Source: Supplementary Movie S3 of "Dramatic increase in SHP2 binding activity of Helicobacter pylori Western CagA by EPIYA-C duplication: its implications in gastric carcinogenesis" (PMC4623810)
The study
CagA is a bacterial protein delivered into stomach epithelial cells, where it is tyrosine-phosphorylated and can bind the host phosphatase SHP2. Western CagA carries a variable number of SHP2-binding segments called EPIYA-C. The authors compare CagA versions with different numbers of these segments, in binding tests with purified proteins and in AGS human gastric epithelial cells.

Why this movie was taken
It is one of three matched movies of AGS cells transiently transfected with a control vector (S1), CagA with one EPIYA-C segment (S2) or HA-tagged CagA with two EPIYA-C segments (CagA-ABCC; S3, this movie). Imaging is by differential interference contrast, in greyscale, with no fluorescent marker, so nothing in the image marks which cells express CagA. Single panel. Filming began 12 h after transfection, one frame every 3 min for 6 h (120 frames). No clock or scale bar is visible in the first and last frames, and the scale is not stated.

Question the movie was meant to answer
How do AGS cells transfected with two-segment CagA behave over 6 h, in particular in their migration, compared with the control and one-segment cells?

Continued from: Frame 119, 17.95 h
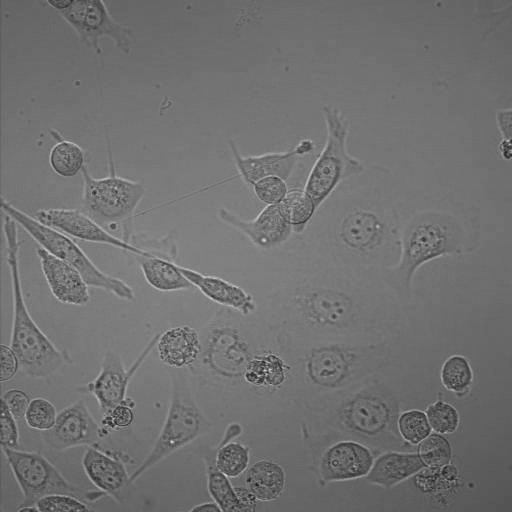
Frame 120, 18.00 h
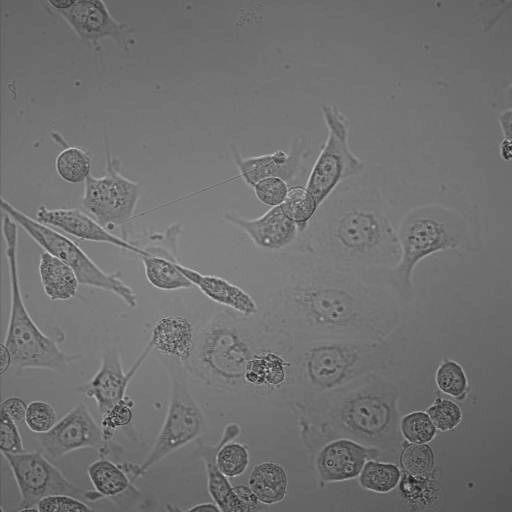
Attachment failure still dominates as filming ends. In the lower-right group, the flat cell bridging the nucleated neighbour and the round cell loses both tapered ends within 3 min and becomes a compact oval. The round cell and its debris shift toward it, probably tugged before the link parted. At the lower left, the tapered cell drops its upper point and rounds just as fast, again fitting strained adhesions rupturing under cortical tension. The thin process's knob recoils further inward along its still-straight strand, so it remains under tension after its front grip failed.

Protrusion continues alongside: the tall left-hand cell widens its lower lamella away from its anchored tail.

The blebbing sphere, already touching the tip of the debris-bearing cell's process at 17.95 h, shifts with that tip and turns slightly angular. It may be caught or reattaching there, but it has not spread, so apoptosis remains possible. CagA's contribution still needs the matched movies.

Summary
AGS gastric epithelial cells crawl by extending lamellipodia, gripping the substrate and contracting until their rear attachments release. At 12.00 h, elongated cells lie among broad, flat and rounded ones. Throughout filming, motile cells stretch, hold a process, then often recoil within 3–9 min and re-elongate over roughly 10–30 min. Examples include tail losses at 13.61–13.76, 14.47–14.52 and 17.45–17.50 h. Fast recoil after slow holding suggests rupture of strained adhesions, probably under myosin tension. At 15.93–15.98 h, a body advances before its tail fails, suggesting that front traction loads the rear.

Many flat cells shift little, although some round, detach or divide. Clear divisions occur near 12.71, 12.86, 13.01, 13.56, 13.76, 14.72, 15.98 and 17.19 h, and several daughters then spread or elongate. Migration is often interrupted: at 16.69–16.94 h one cell crosses a neighbour, while others mainly recoil or repolarise nearby. By 18.00 h, elongated, flat and rounded cells still coexist, so no state has taken over the population.

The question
The movie answers partly. AGS cells in this two-segment CagA culture show a mixed response: some elongate strongly and migrate through repeated stretch and release, while many flat cells barely travel. Elongation and mixed shapes are clear at 12.00, 14.87 and 18.00 h; crossing over a neighbour is shown around 16.69–16.94 h, and tail recoil by 15.98 h.

The matched fields point to more movement here. The control cells are mostly flat and stay in one cohesive island; the one-segment field has some spindle cells among slow ones. Cell textures that could be followed moved about three times farther in 15 min here than in the control field, assuming equal magnification; the one-segment field was between control-like and intermediate. This agrees with other work linking more EPIYA-C segments to stronger SHP2 binding and migration (PMC5408210). It is still one field per condition, expression is unmarked, and looser cell contacts alone could raise movement. SHP2 binding and focal adhesion kinase activity are not visible, so the molecular cause remains untested.

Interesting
1. A process becomes a probable anucleate, motile fragment. The cell above the long-cell bundle stretches between two fronts from about 14.9 h; at about 16.5 h the process loses its visible link to the nucleated parent. Its swelling and tip then advance until about 17.7 h, and it recoils after 17.90 h. Another bacterial effector, BepC, fragments cells that fail to retract their rear (PMC7842913), and H. pylori-infected AGS cells show a retraction defect (PMC2517590). Confidence is moderate, because overlap could hide a thread. Membrane and nuclear labels, with laser severing, would test continuity and motility.

2. A cell near the lower edge rounds between 13.2 and 13.6 h and stays round to 18.00 h without dividing, over 4 h, whereas the largest mitotic cell here goes from rounding to cleavage in about 33 min. It could be arrested in mitosis, poorly attached or dying. In other work, CagA inhibits the polarity kinase PAR1b and delays the prophase/metaphase transition (PMC6952403). Beside it, sisters cleaved at 12.86 h stay joined by a strand until at least 16.2 h, perhaps from delayed abscission. Confidence is high in the persistence and low in the cause. Histone and tubulin markers with tagged CagA would distinguish these outcomes.

3. Some daughters become spindle-shaped within about 25 min of division (13.01 h onward), so post-mitotic respreading could inflate "hummingbird" counts. Confidence is high in the shape change but low in CagA dependence. Lineage tracking of marked expressers and non-expressers would test it.

